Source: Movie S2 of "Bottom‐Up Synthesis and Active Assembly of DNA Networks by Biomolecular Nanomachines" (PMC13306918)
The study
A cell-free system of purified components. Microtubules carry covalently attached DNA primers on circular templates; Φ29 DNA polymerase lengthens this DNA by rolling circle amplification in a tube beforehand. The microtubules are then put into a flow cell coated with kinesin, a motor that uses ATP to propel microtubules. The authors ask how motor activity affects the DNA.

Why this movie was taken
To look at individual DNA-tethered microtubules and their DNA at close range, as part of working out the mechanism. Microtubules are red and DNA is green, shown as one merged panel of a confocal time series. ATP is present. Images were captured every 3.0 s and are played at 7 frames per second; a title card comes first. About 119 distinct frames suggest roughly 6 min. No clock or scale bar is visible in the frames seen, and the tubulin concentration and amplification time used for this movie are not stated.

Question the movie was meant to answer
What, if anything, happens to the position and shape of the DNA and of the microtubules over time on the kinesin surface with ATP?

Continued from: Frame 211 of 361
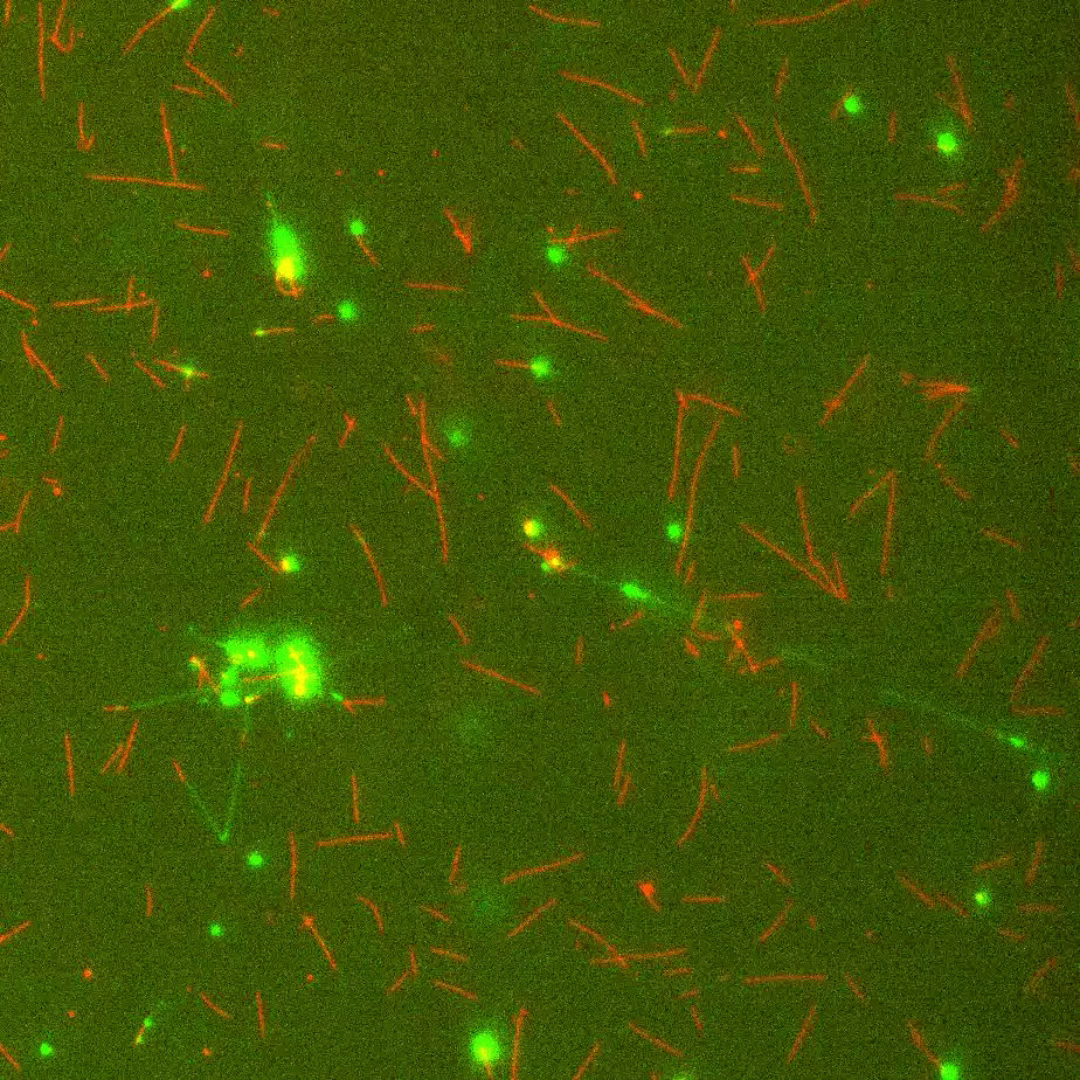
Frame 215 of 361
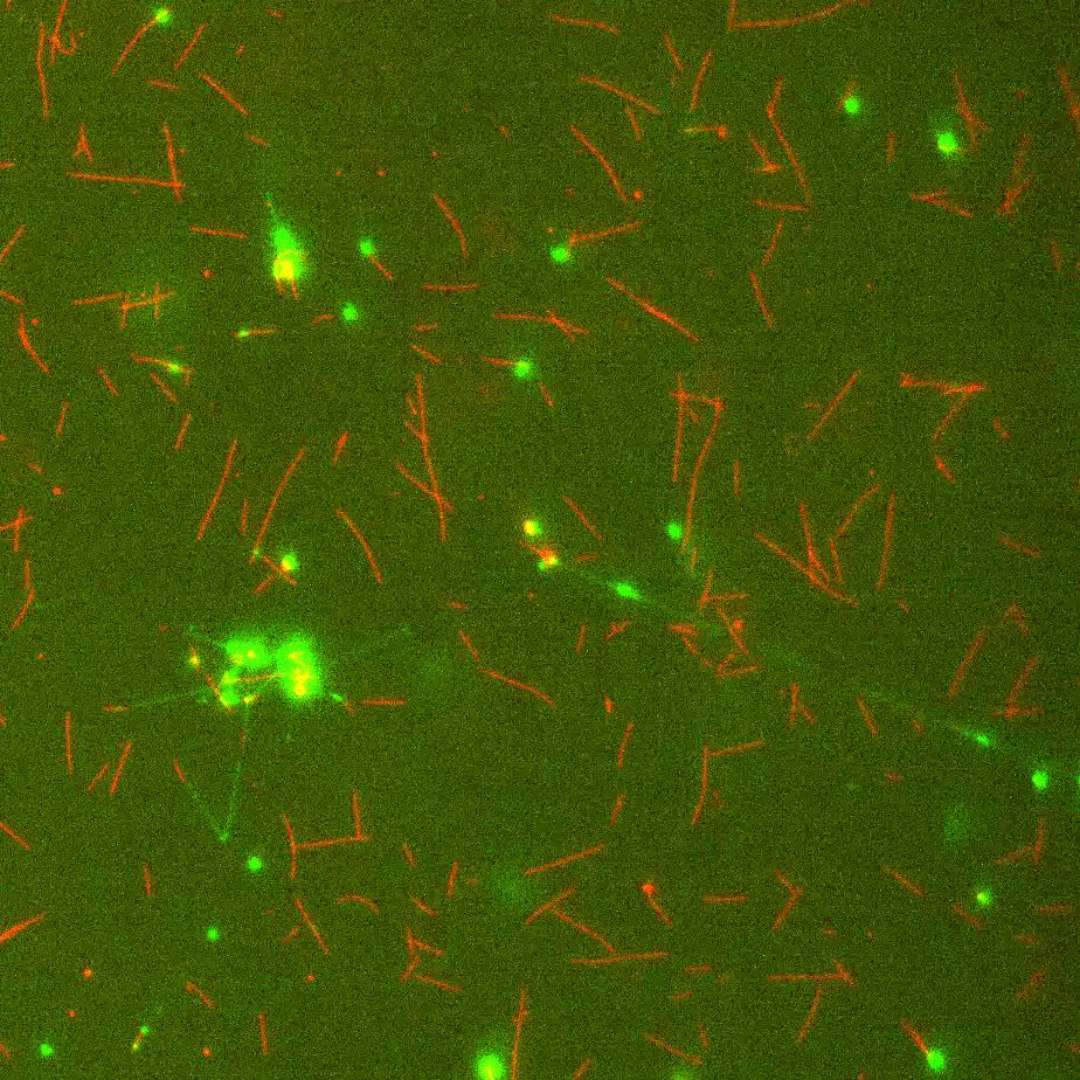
The long DNA thread slips at its far side and recoils, which is better evidence of stretching than its earlier stillness. In one new image, probably 3 s, its far globule jumps just over 3 µm back toward the carrier microtubule, nearly twice as far as free microtubules glide. Kinesin transport is therefore an unlikely cause, while elastic DNA contracting after a contact slips or breaks fits well. The faint DNA that continues past the far globule swings sideways by about 1 µm at the same moment and now runs through the next, stationary globule. The thread probably let go of one contact and was caught on another.

The middle globule also shifts about 0.6 µm toward the carrier, as expected if the pull from beyond it weakens. Recoil is incomplete: the carrier-to-far-globule span is still about 43 µm, and the carrier creeps by about 0.3 µm, so other contacts still hold. The far globule is therefore a coil between attachments and not the end of the thread.

The cluster's sharp corner stays fixed, consistent with a firm anchor, while a microtubule beside the cluster slides about 2 µm outward. Several compact DNA loads keep pace with free filaments.

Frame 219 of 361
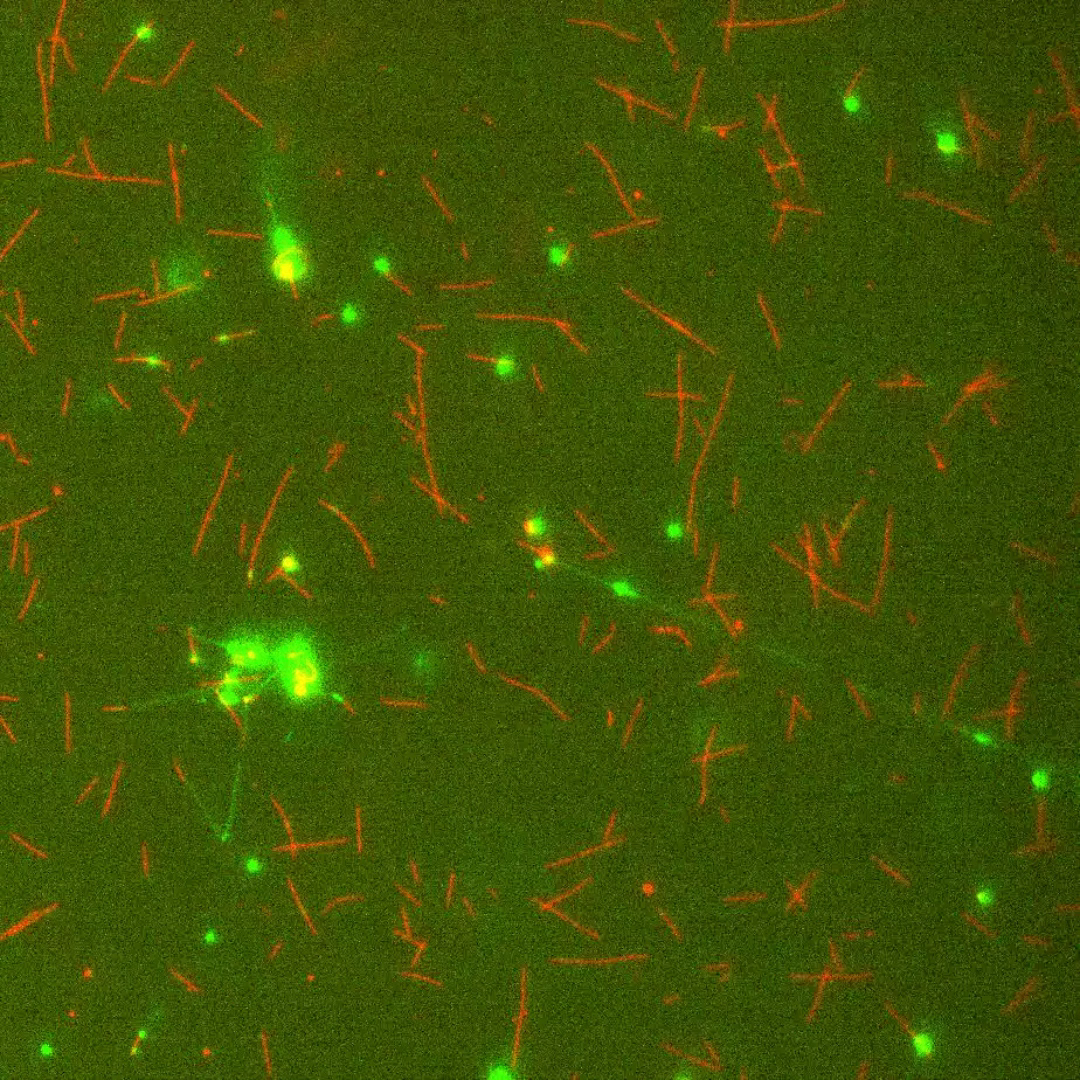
The recoil of the long thread was over within about one image, and its motors have already begun to take up the slack. During one further image, probably 3 s, the carrier and the middle globule each creep 0.3 to 0.4 µm outward while the far globule stays within about 0.1 µm, so the span starts to grow again from about 43 µm. A freely released coil should have kept contracting, so the DNA probably slipped and caught again on remaining contacts.

ATP is not limiting, because free microtubules slide 1.5 to 2 µm and several compact DNA loads travel about 2 µm with their carriers. The microtubule beside the cluster slides another 2 µm outward while the adjacent DNA stays behind, so they were not firmly joined. The faint thread on that side is no longer visible, through detachment or loss of focus.

At the comet's blunt end the curved microtubule is back over the top of the DNA mass. It has gone once around clockwise in a little over 20 s, close to ordinary gliding speed along its circle. Kinesins are thus driving a filament that its contact with the comet probably prevents from leaving.

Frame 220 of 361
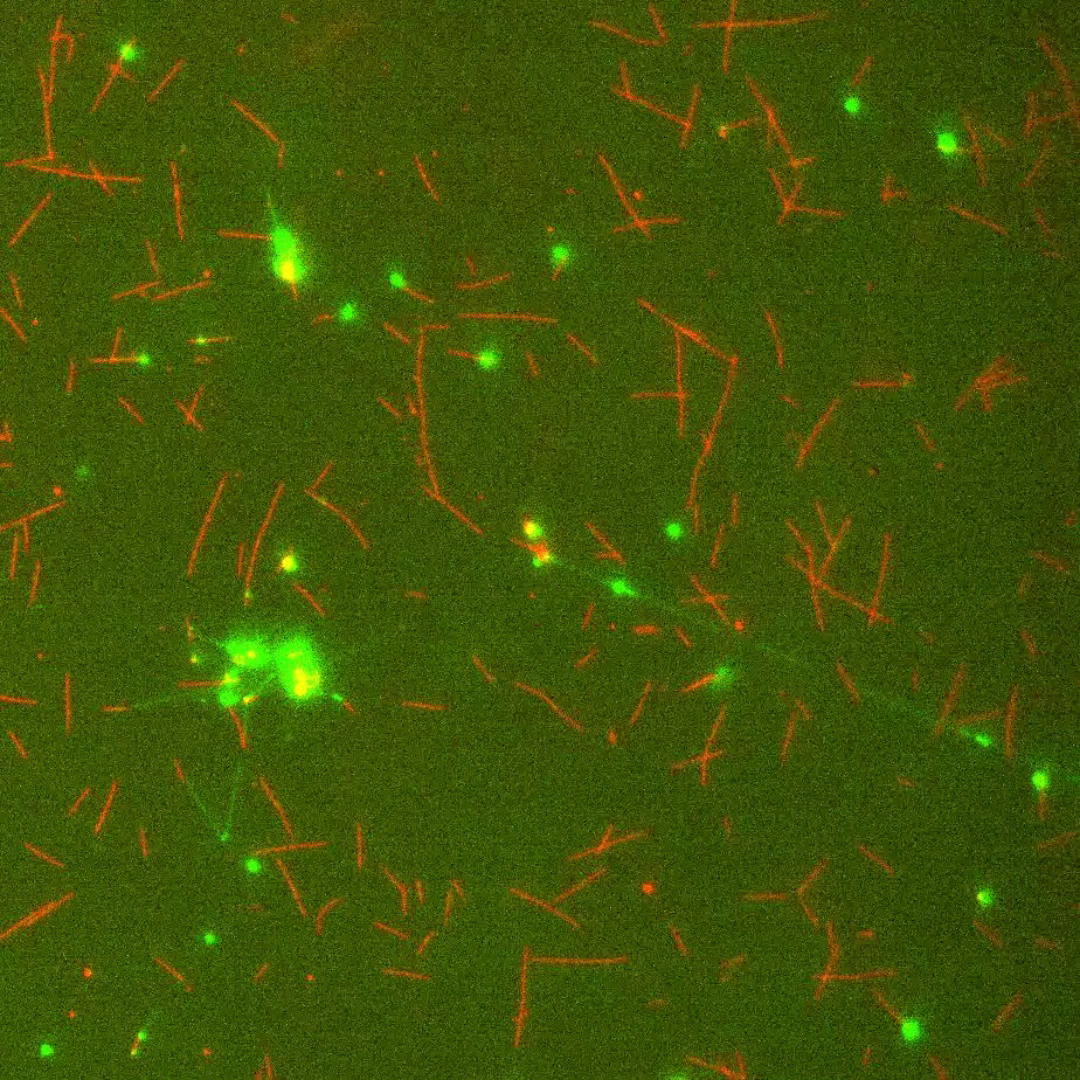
Kinesins move the free microtubules another 1.5 to 2 µm, and the long DNA thread continues to lengthen slowly. The carrier creeps about 0.3 µm and the middle globule about 0.2 µm outward while the far globule stays within about 0.1 µm, so the span grows to about 44 µm and the contacts that caught after the recoil still hold. The cluster's threads, their outer microtubules and the sharp corner are unmoved.

One lightly loaded microtubule, left of the anchored comet, shows how extension might begin. It slides about 2.3 µm, but its globule follows only about 0.7 µm, ending at the rear tip. The DNA may be taking up tether slack, or may only have lain along the filament. Other globules trail their carriers at nearly full speed.

The circling microtubule is no longer seen at the comet after its turn. It may have left, straightened along the DNA or risen out of focus; the comet's haze also fades, so focus may contribute.

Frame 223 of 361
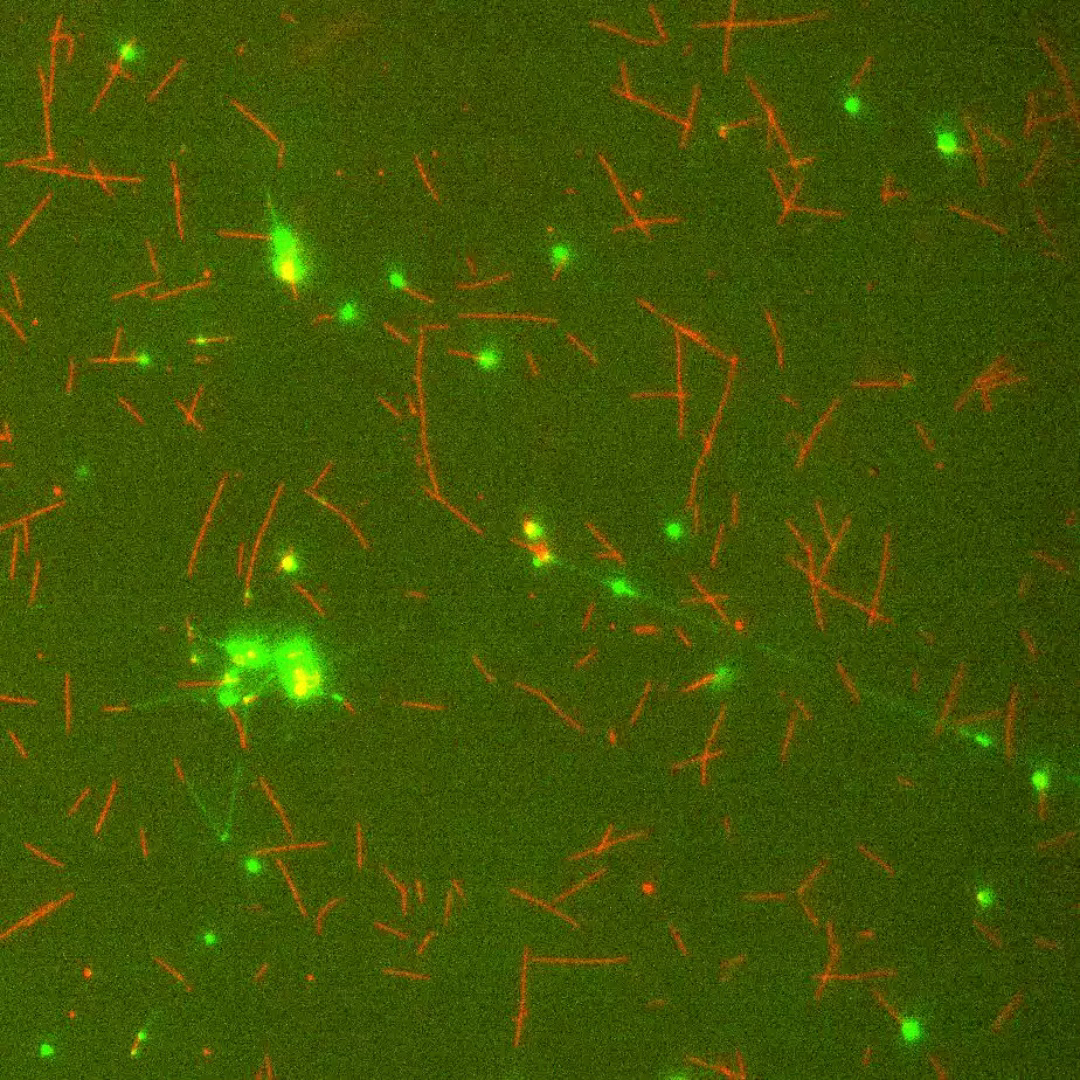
The system shows no new behaviour here, because this is almost certainly the same exposure held on screen and not another 3 s of motor activity. DNA-free microtubules, which had been gliding 1.5 to 2 µm per image, keep exactly the same positions, and so do the globules they were carrying. Even the faint, out-of-focus DNA coils, which should keep jiggling thermally whether or not the kinesins have ATP, do not move.

The stillness of the long thread, its carrier and the cluster's sharp corner therefore adds nothing to the case for tension or anchoring. The next new image should show whether the lightly loaded microtubule near the comet draws its lagging globule out into a thread, tows it at full speed, or leaves it behind. These outcomes would point to a tether catching on the surface, slack being taken up, or DNA that was never firmly attached.

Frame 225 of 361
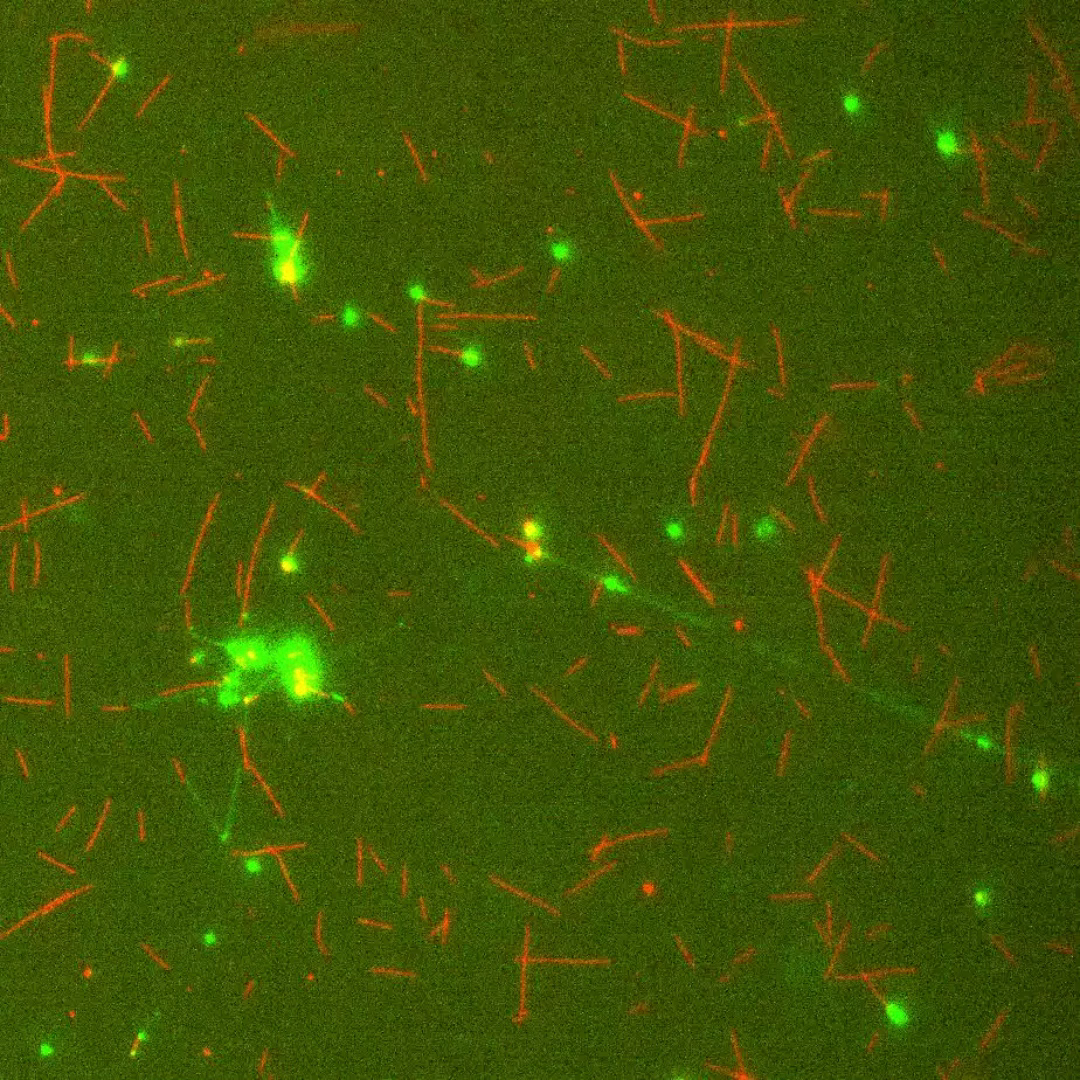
The kinesins resume full-speed gliding, and the long DNA thread lengthens slightly from its carrier's end. Free microtubules slide about 2 µm, while the carrier and its attached DNA spot creep nearly 1 µm away from the far globule, which barely moves. The middle globule follows by about 0.7 µm. The span grows to roughly 44 to 45 µm, as expected if motors on the carrier are pulling on DNA held farther along. The neighbouring globule stays put, so stage drift is unlikely. The cluster's sharp corner also remains fixed.

The lightly loaded microtubule near the comet answers the earlier question: it glides about 2 µm, but its lagging globule jumps about 5 µm forward to lie over its middle. Thermal motion or elastic recoil of a slack tether probably carried it, so the DNA had not firmly caught on the surface. A different coil drifting into place cannot be excluded. Other compact globules trail their microtubules at nearly full speed.

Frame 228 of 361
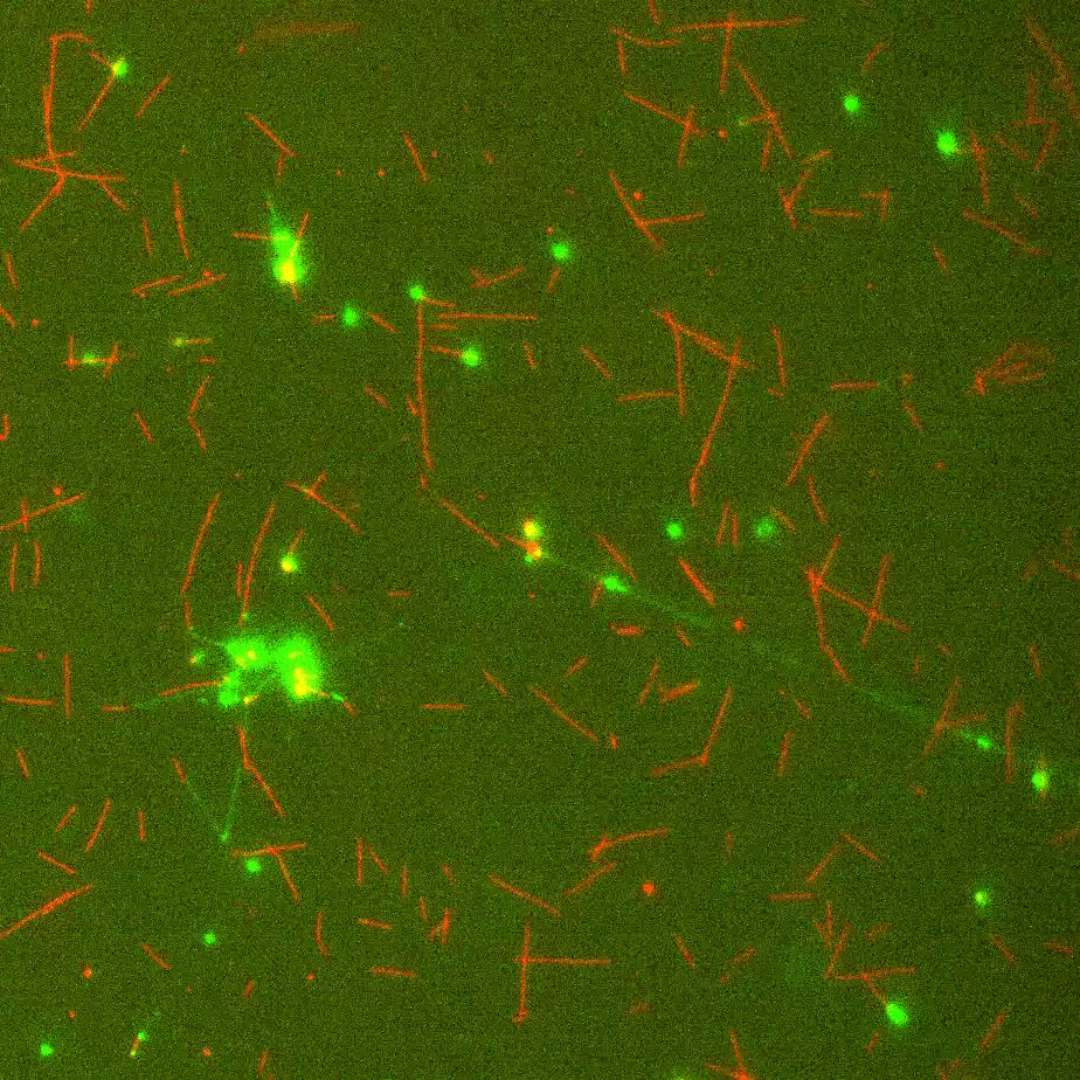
The system shows no new activity, because this is almost certainly the previous exposure still on screen. DNA-free microtubules that had just glided about 2 µm are in exactly the same places, and so are the compact DNA globules travelling with them. The faint, out-of-focus coils, which thermal motion alone should shift, are also unchanged.

The long thread's steady span of about 44 to 45 µm therefore cannot show whether its carrier has stalled again, and the cluster's fixed corner gains no further support as an anchor. The next new exposure can test the recent lengthening. If the kinesins on the carrier are really loading the DNA, the carrier should creep farther, stop as tension rises, or be drawn back if a contact slips. If the nearly 1 µm step was only a fluctuation, the carrier and the middle globule should wander back with no change at the far globule.

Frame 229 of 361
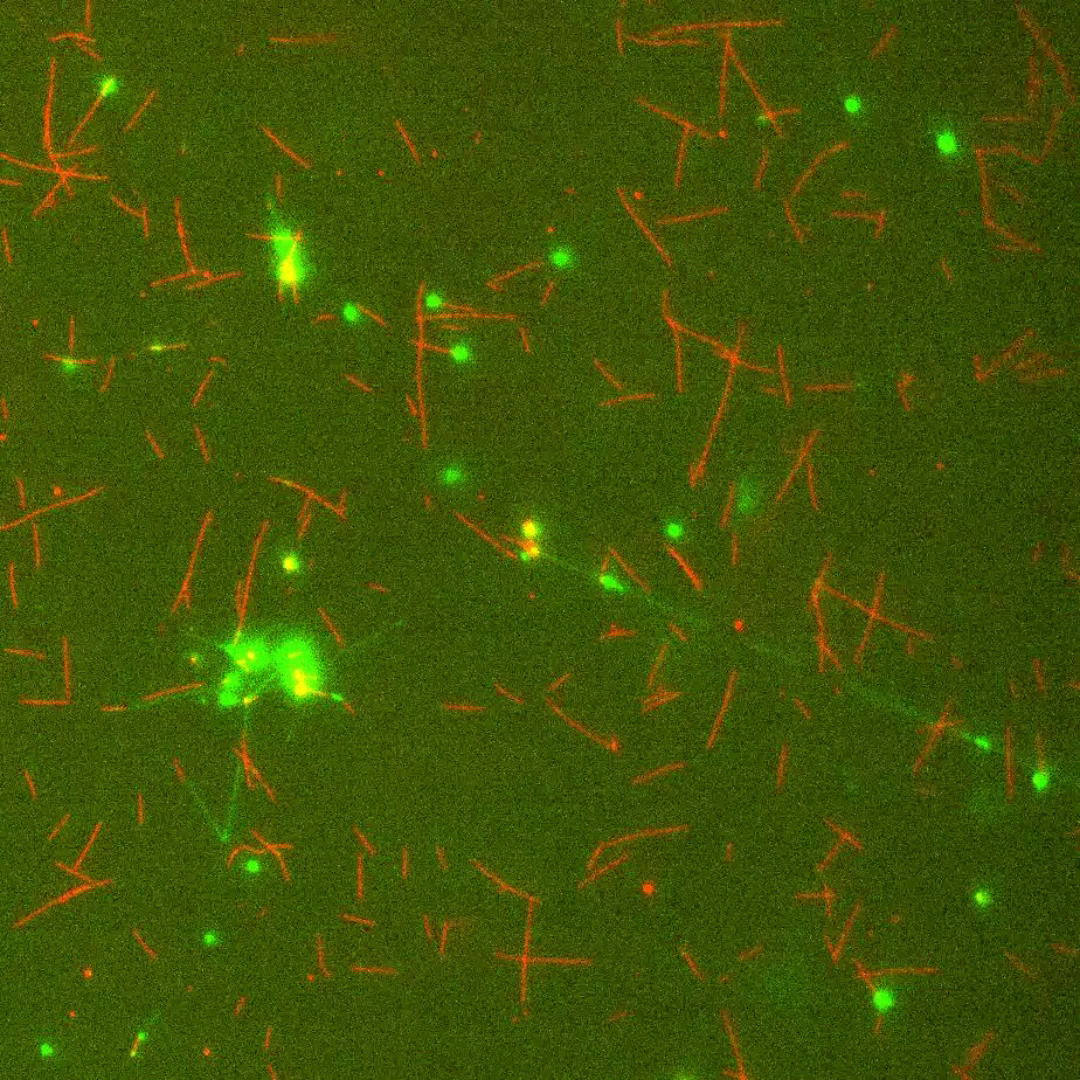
The long DNA thread passes the test from the last note in favour of continued loading: its carrier creeps outward again and nothing slips back. The carrier and the middle globule each move 0.3 to 0.4 µm, about half the previous step, while the far globule stays within about 0.1 µm, so the span grows slightly to about 45 µm. Free microtubules slide 1.5 to 2 µm, so the kinesins have not slowed. Rising DNA tension would explain the smaller step, though adhesion of the carrier's globule could do the same. The cluster's sharp corner holds.

The lightly loaded microtubule near the comet now carries its globule at nearly full speed, each moving about 2 µm, so the two are probably tethered near the filament's middle. A loose, blurred globule moves over 3 µm and fades, as expected for a coil diffusing out of focus.

A faint thread from the cluster to a small DNA spot is visible again, so a thread's disappearance alone is weak evidence of detachment. At the comet, a filament that lay along its axis now reaches the blunt end, where two microtubule ends stick out.

